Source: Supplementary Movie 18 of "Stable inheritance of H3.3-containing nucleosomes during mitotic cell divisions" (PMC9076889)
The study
The authors label histones H3.1 or H3.3 already present in mouse embryonic stem (ES) cells, follow the label in single living cells by time-lapse microscopy, and test whether certain DNA replication proteins affect what happens to these old histones.

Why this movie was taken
It shows the Mcm2-2A mutant (Mcm2, a replicative helicase subunit, altered in its histone binding); wild type and other mutants are in companion movies. Endogenous H3.3 carries a SNAP tag, pulse-labelled for 30 min with the dye 647-SiR and washed at least 4 h before imaging, so the label marks old H3.3 only. Right panel, magenta: labelled H3.3-SNAP. Left panel, green: mAG-geminin, a cell cycle reporter that is high in S and G2 and low in late mitosis and G1. The panels appear to show the same field. Frames are maximum projections over 21 µm depth, by the methods taken every 20 min for up to 16 h; no clock is printed. Scale bar 10 µm.

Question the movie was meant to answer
In Mcm2-2A cells, does the total old H3.3 signal of a tracked cell change over the cell cycle, and if so, at which stage judged by geminin?

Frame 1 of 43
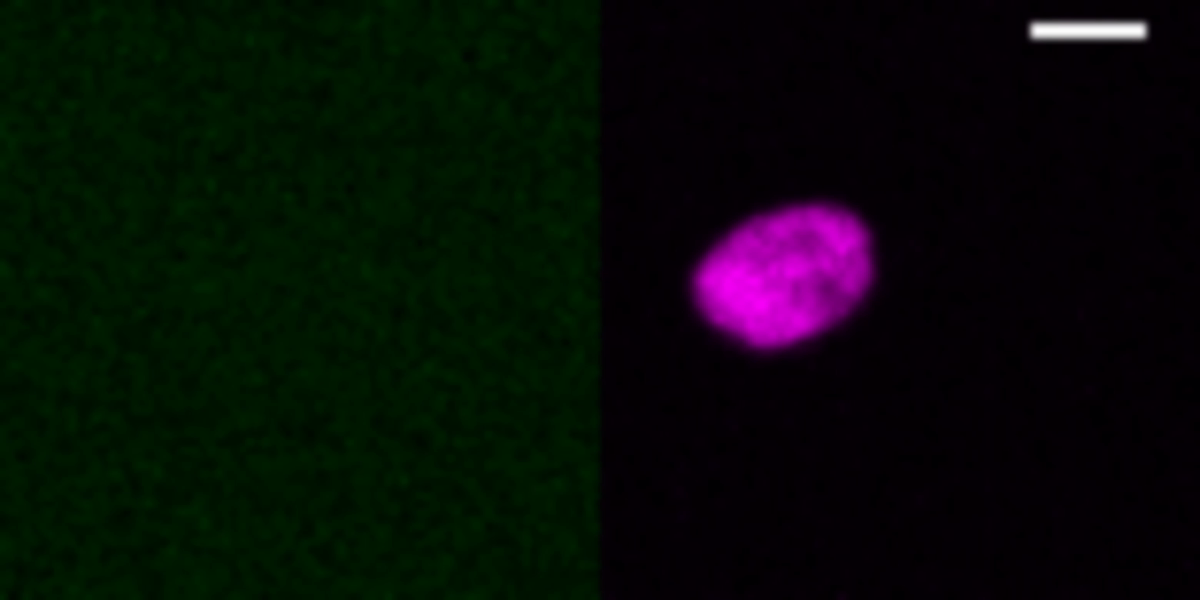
The cell is an interphase mouse ES cell, most likely in G1, with its old H3.3 still built into chromatin throughout the nucleus. The geminin reporter is at background, which fits destruction by APC/C-Cdh1 after mitosis and through G1, although very early S, before the reporter has built up, would look the same. Endogenous geminin has been reported to persist through G1 in mouse ES cells because APC/C is partly suppressed [PMC3083515], but geminin-based reporters still separate G1 from S/G2/M in these cells [PMC6541595]. The oval nucleus, about 15 µm long, is filled with labelled H3.3 and shows no condensed chromosomes. Its signal is mottled, with dimmer patches that are probably nucleoli or H3.3-poor chromatin, though the projection blurs these together.

SNAP binds its dye covalently and H3.3 made after the pulse is unlabelled, so the label follows a fixed pool that can only be kept, lost or shared between daughters. In other work, H3.3 is deposited outside replication by HIRA and by ATRX-DAXX, and it turns over with transcription. At forks, nucleosomes are disrupted and old H3-H4 must be passed to the daughter strands. Mcm2's histone-binding region helps with this, mainly toward the lagging strand [PMC11351467], and the 2A mutation weakens that binding.

The test is whether total label falls as geminin rises, which would point to loss in S/G2, or drifts down steadily, as turnover or bleaching would cause. This frame supplies only the starting level.

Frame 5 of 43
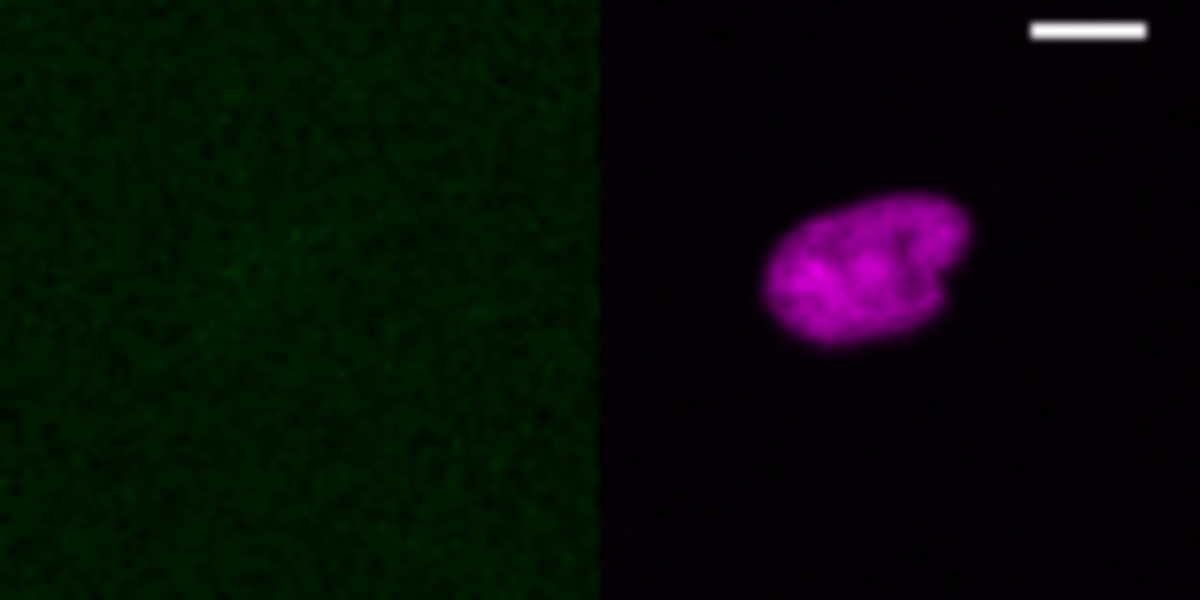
The cell is still in G1 or has only just entered S: over about 80 min geminin stays essentially at background, with at most a faint haze over the nucleus in the latest frame, too weak to call a rise.

Old H3.3 is already less concentrated: its mean brightness over the nucleus falls by about 20%, including the region that began brightest. The nucleus has meanwhile lengthened to roughly 18 µm and covers about 20% more area, so most of this is probably the same chromatin spread through a larger nucleus, as expected during interphase growth. Summed over the projection, the label falls only about 6%, which transcription-linked H3.3 turnover, bleaching or a change in nuclear thickness could each produce. A maximum projection does not give true total label, so net loss is not established, and a fall before clear geminin accumulation cannot be pinned on replication.

The nucleus also shifts several micrometres, changes outline repeatedly and is now notched. ES cell nuclei are soft, with little lamin A, so cytoskeletal forces probably dent it; without condensed chromosomes, this is not mitosis.

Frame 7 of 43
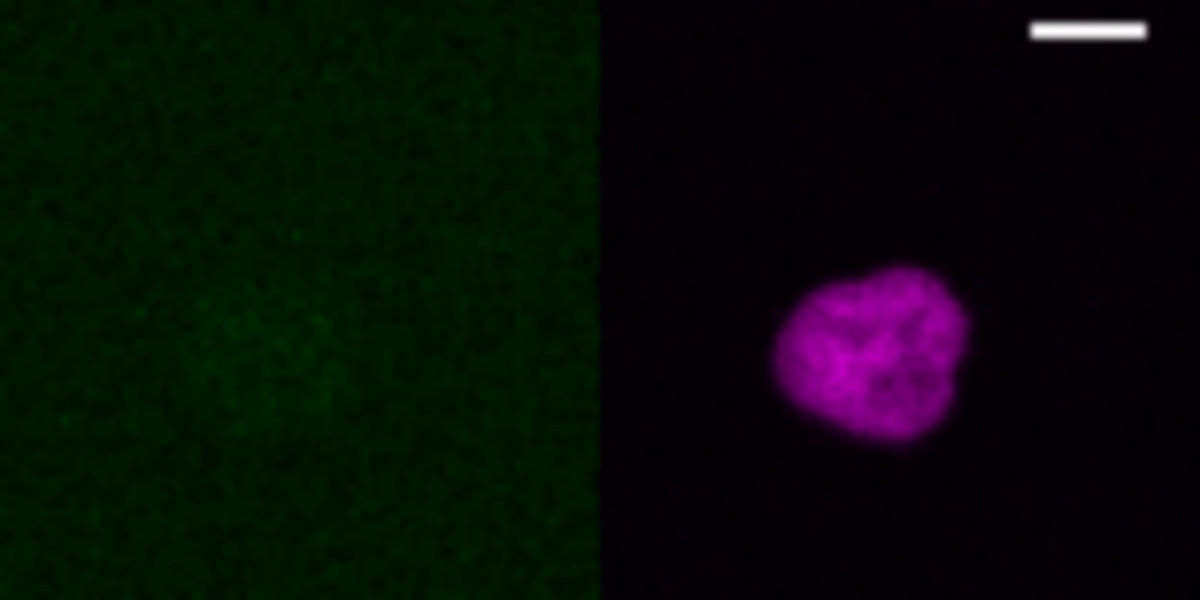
The cell is now probably crossing from G1 into S phase: geminin has begun to accumulate in the nucleus. The signal is barely above background, but it appears over the nucleus in both new time points and moves with it by about 7 µm, so the haze suspected earlier now looks real. Geminin builds up once APC/C-Cdh1 is switched off near S-phase entry, so forks may just be starting to meet labelled nucleosomes, although no replication marker shows this directly.

The cell keeps its old H3.3 throughout the nucleus while the brightness follows nuclear shape. The label first brightens slightly as the nucleus rounds into a smooth, compact oval, then dims over the last 20 min as the nucleus spreads into a broader, lobed outline about 17 by 15 µm. Summed over the projection it ends within about 1% of where it started, so this step gives no evidence of fork-linked loss.

The notch disappeared within 20 min, which supports a passing dent in a soft nucleus. A dimmer patch near one edge is probably a nucleolus.

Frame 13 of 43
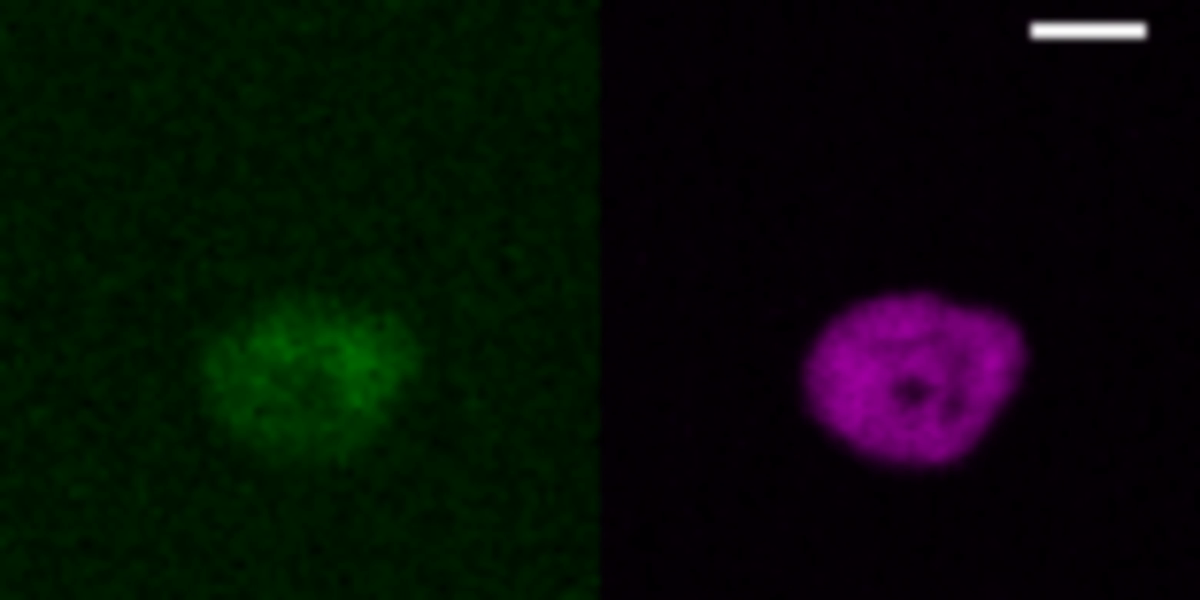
The cell is now in S phase: geminin climbs in small steps over about 2 h, from barely detectable to a clear nuclear signal, as expected with APC/C-Cdh1 off. Forks are therefore probably moving through labelled chromatin, although geminin cannot say how far replication has gone.

Old H3.3 stays spread through the whole nucleus and dims by only about 12%, with no abrupt drop as geminin rises. Meanwhile the nucleus widens from about 17 to 19 µm at a similar height and covers about 13% more area, so spreading accounts for almost all of the dimming: summed over the projection, the label stays within about 2%. The signal also recovers slightly when the nucleus becomes more compact, then weakens as it broadens again, which histone loss could not do. A small fork-linked loss, turnover or bleaching could still be hidden, because a flattening nucleus shows more of its label in a maximum projection.

Two H3.3-poor holes become distinct, and geminin is also weaker over the larger one. That supports nucleoli, probably clearer now because the nucleus is flatter, with less chromatin above and below them.

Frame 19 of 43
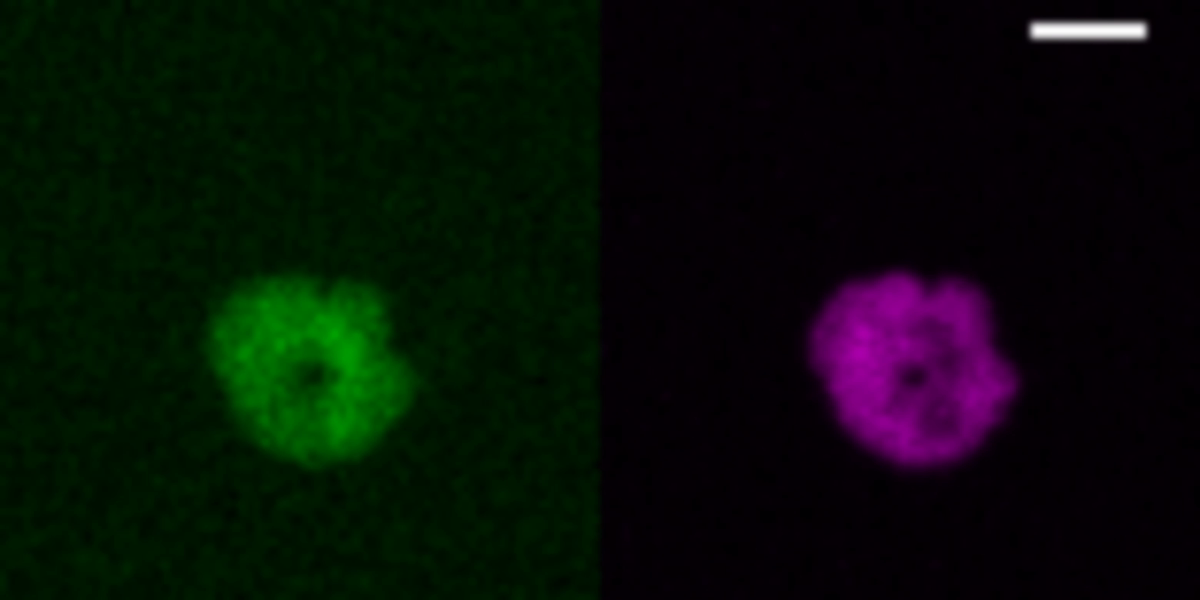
The cell is probably well into S phase: geminin climbs steadily over these 2 h and is now strong throughout the nucleus, about 4 h after it first appeared. ES cells typically spend many hours in S, so mid-S is a reasonable guess, though early G2 cannot be excluded.

The cell seems to keep most of its old H3.3 meanwhile. The label dims only slightly over a similar projected nuclear area, with no drop to match the geminin rise. If forks are running, the mutant is not shedding old H3.3 abruptly, but slow loss could escape a maximum projection.

The central hole persists in both H3.3 and geminin, strengthening the nucleolus reading. The H3.3-poor patches beside it are not matched by weak geminin, so the second hole noted earlier may be H3.3-poor chromatin rather than a nucleolus.

The envelope bulges, smooths and then forms clefts that last at least 20 min, probably from cytoskeletal forces. The chromatin remains uncondensed, so this is not mitosis.

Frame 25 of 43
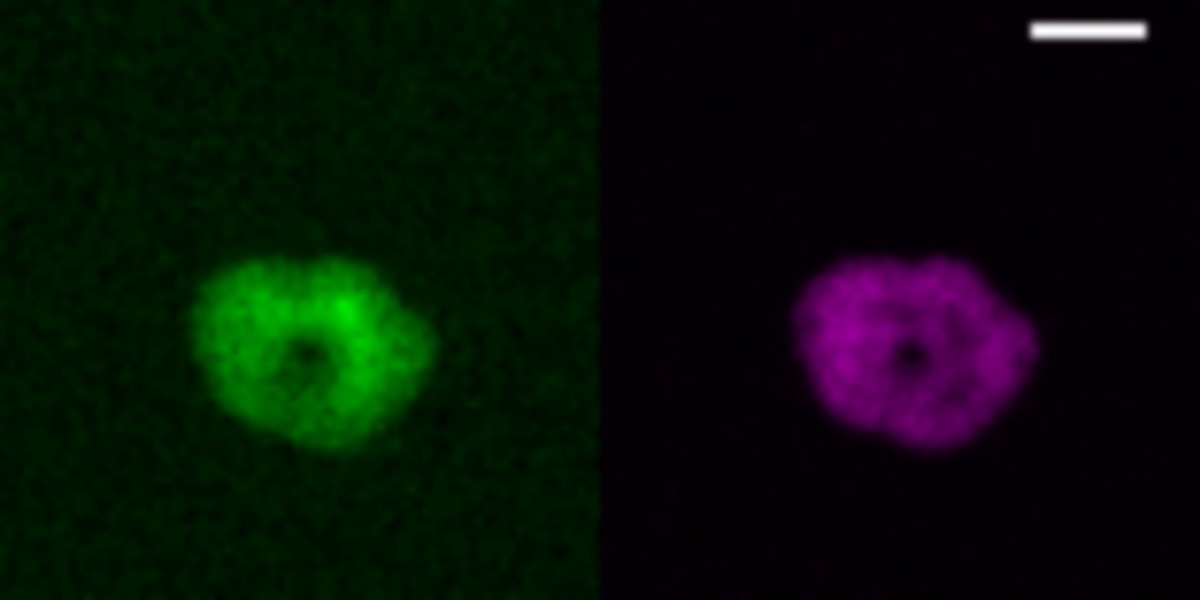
The cell is probably in late S or early G2: geminin keeps accumulating over these 2 h and is now bright throughout the nucleus, about 6 h after it first appeared. APC/C-Cdh1 evidently remains off, but geminin alone cannot mark the end of replication.

Old H3.3 becomes less concentrated, dimming by about 13%, mostly in the last hour. The nucleus meanwhile widens from about 18 to 21 µm at similar height, consistent with growth or flattening. Spreading dilutes both signals, so geminin's rise implies continued net accumulation; in the last hour its brightness barely changes only because the nucleus is spreading. The roughly 18% larger projected area accounts for all of the H3.3 dimming: summed over the projection, the label stays within about 2%. The mutant cell therefore shows no visible loss of old H3.3 while geminin climbs, although a maximum projection of a flattening nucleus could mask a slow fork-linked loss, turnover or bleaching.

The probable nucleolus remains poor in both markers. Clefts form and relax within 20-40 min, including a brief two-lobed shape, but chromatin stays uncondensed, so this is nuclear deformation rather than division.

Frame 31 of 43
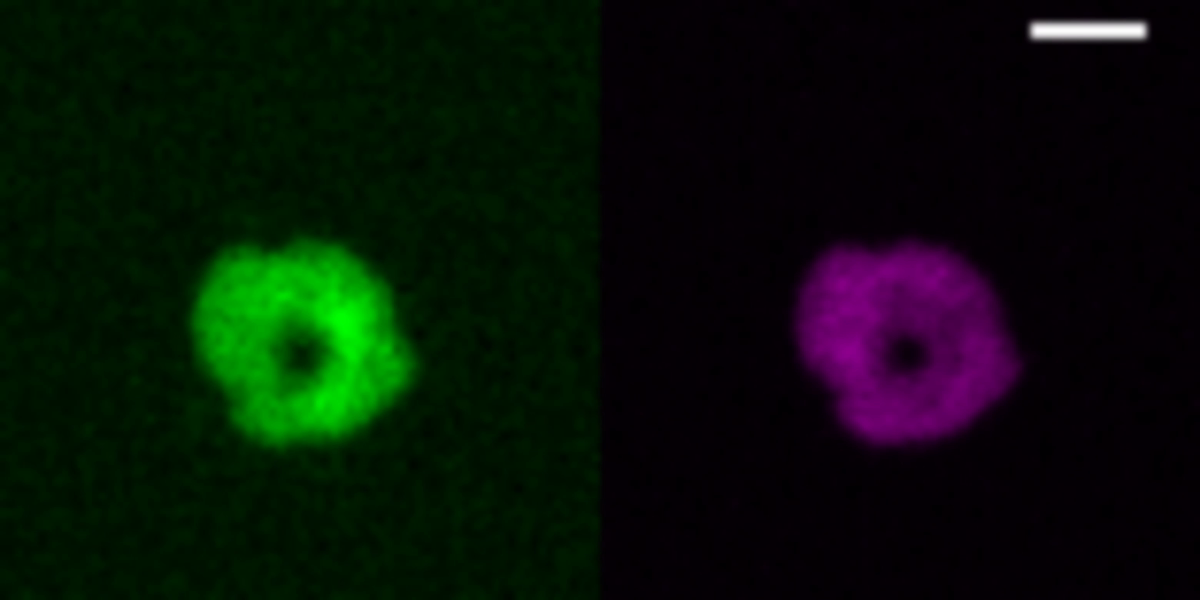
The cell is still in interphase, probably late S or G2. Geminin rises by about another third over these 2 h, as large a proportional rise as in the previous 2 h and about 8 h after it first appeared, so APC/C-Cdh1 remains off. The persistent nucleolus and lack of condensed chromosomes show no sign of mitotic entry.

Old H3.3 now shows its first step down since geminin appeared. Its mean brightness falls only about 3%, but the nucleus does not spread: it goes from about 21 to 19 µm wide, slightly taller, with a slightly smaller projected area. Summed over the projection, the label falls about 6%, most of it about 9 h into the movie, when the nucleus becomes more compact, and it does not recover when the nucleus spreads again. Flattening cannot explain this fall. Growth in depth could, because a thicker nucleus hides label in a maximum projection; otherwise slow loss at forks, turnover or bleaching is needed.

Geminin becomes strongest on one side of the nucleolus, where H3.3 is relatively weak. Looser chromatin there may leave more room for geminin, though this is a guess.

A deep cleft reaches toward the nucleolus, yet the outline is nearly smooth 40 min later, again fitting a soft, deformable nucleus.

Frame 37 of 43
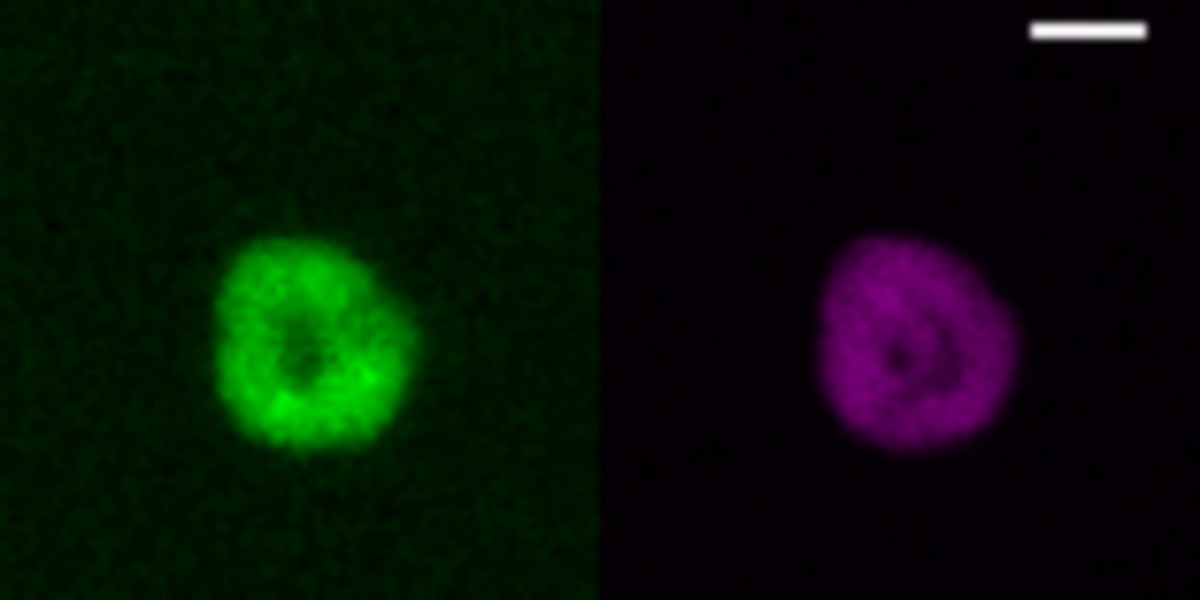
The cell is probably in late S or G2. Geminin stops climbing and stays near its plateau about 10 h after it first appeared, perhaps slightly lower by the end, so synthesis and loss may now be nearly balanced. With no sharp fall and no condensed chromosomes, mitosis has not begun.

The nucleus becomes smoother and more compact, going from about 19 to 17 µm wide at a slightly greater height. The nucleolar hole grows shallower in both markers over the last 40-60 min, probably because the nucleus thickens and chromatin moves over or under the nucleolus; partial nucleolar disassembly before mitosis is a less certain alternative.

Old H3.3 barely changes in brightness, although a more compact outline should have concentrated it. Summed over the projection, the label falls about 8% in the first hour, continuing the earlier decline, and then holds nearly steady for the second hour. The fall therefore comes as geminin reaches its plateau rather than during its rise. Slow loss or bleaching could cause it, but so could increased depth, and bleaching alone would not be expected to stop.

The geminin-rich region shifts around the nucleolus and no longer matches the H3.3-poor crescent beside it, weakening the earlier looser-chromatin guess.

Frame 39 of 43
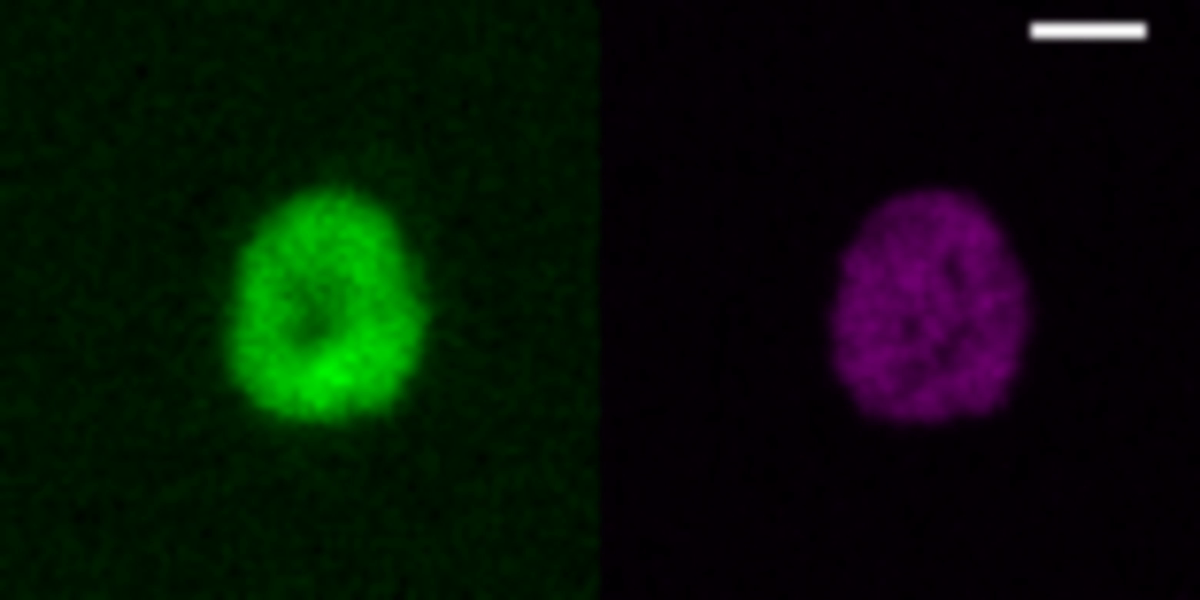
The cell is probably in G2 and may be starting to condense its chromatin before mitosis. Old H3.3 becomes coarser-grained in the last 20 min: the single nucleolar hole and its crescent give way to several small dark gaps between slightly brighter clumps or strands. Early condensation gathers nucleosomes into fibres and leaves such gaps, but discrete chromosomes are not visible, and one time point could also reflect rotation or rearrangement of the nucleus.

Geminin holds its plateau and remains nuclear, so APC/C has not begun destroying it and the envelope is probably still largely intact. Its central hole becomes broader and shallower while the matching H3.3 hole breaks up. That makes early nucleolar disassembly somewhat more plausible than before, though still unproven.

Old H3.3 dims slightly as the nucleus lengthens from about 18.5 to 20 µm at similar width, so spreading could explain much of it. There is again no abrupt loss. The corner-like bulge and indentation relax within 20 min, like earlier deformations.

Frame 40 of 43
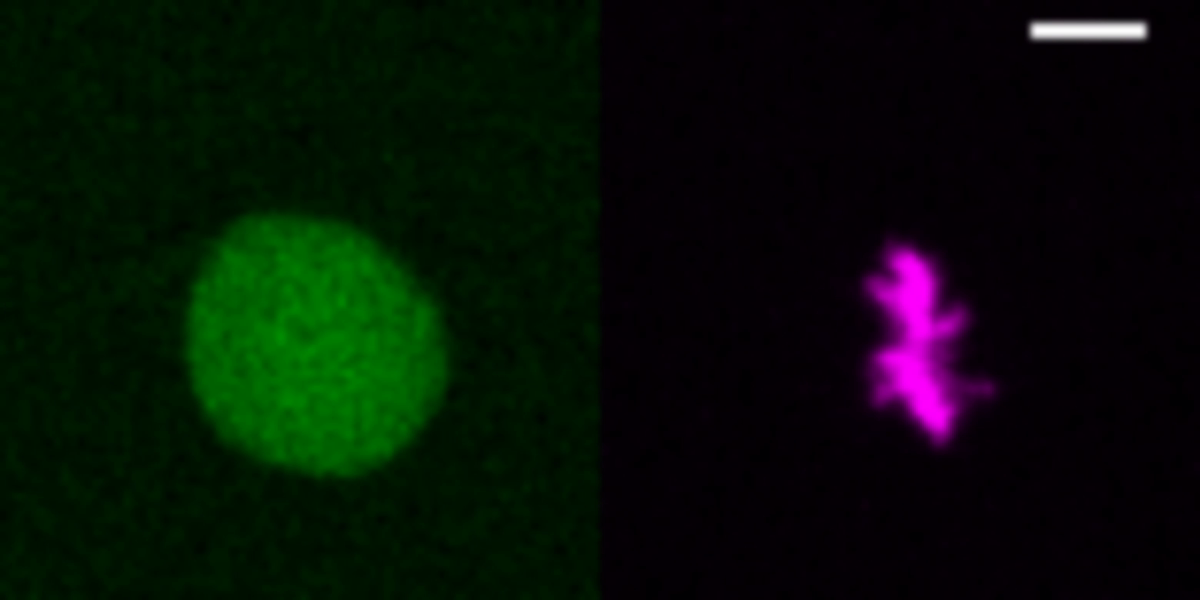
The cell has entered mitosis and reached late prometaphase or metaphase within 20 min. Its chromosomes are condensed into a plate about 18 µm long, seen roughly edge-on, with several arms still projecting. Kinetochore microtubules are probably holding centromeres near the spindle equator while arms trail outward. This supports the coarse chromatin of the previous time point as early condensation.

Geminin now fills a rounded cell body about 22 µm across, without a nucleolar hole, so the nuclear envelope has broken down. Its weaker signal fits dilution into the cytoplasm; APC/C-driven destruction usually starts nearer anaphase, though some loss cannot be excluded.

Old H3.3 brightens sharply because condensation packs the same fixed pool into a small volume, not because label was gained. It stays on the chromosomes with no visible cytoplasmic haze, so much old H3.3 has remained chromatin-bound into mitosis. The very bright, probably saturated plate cannot show how much was lost earlier.

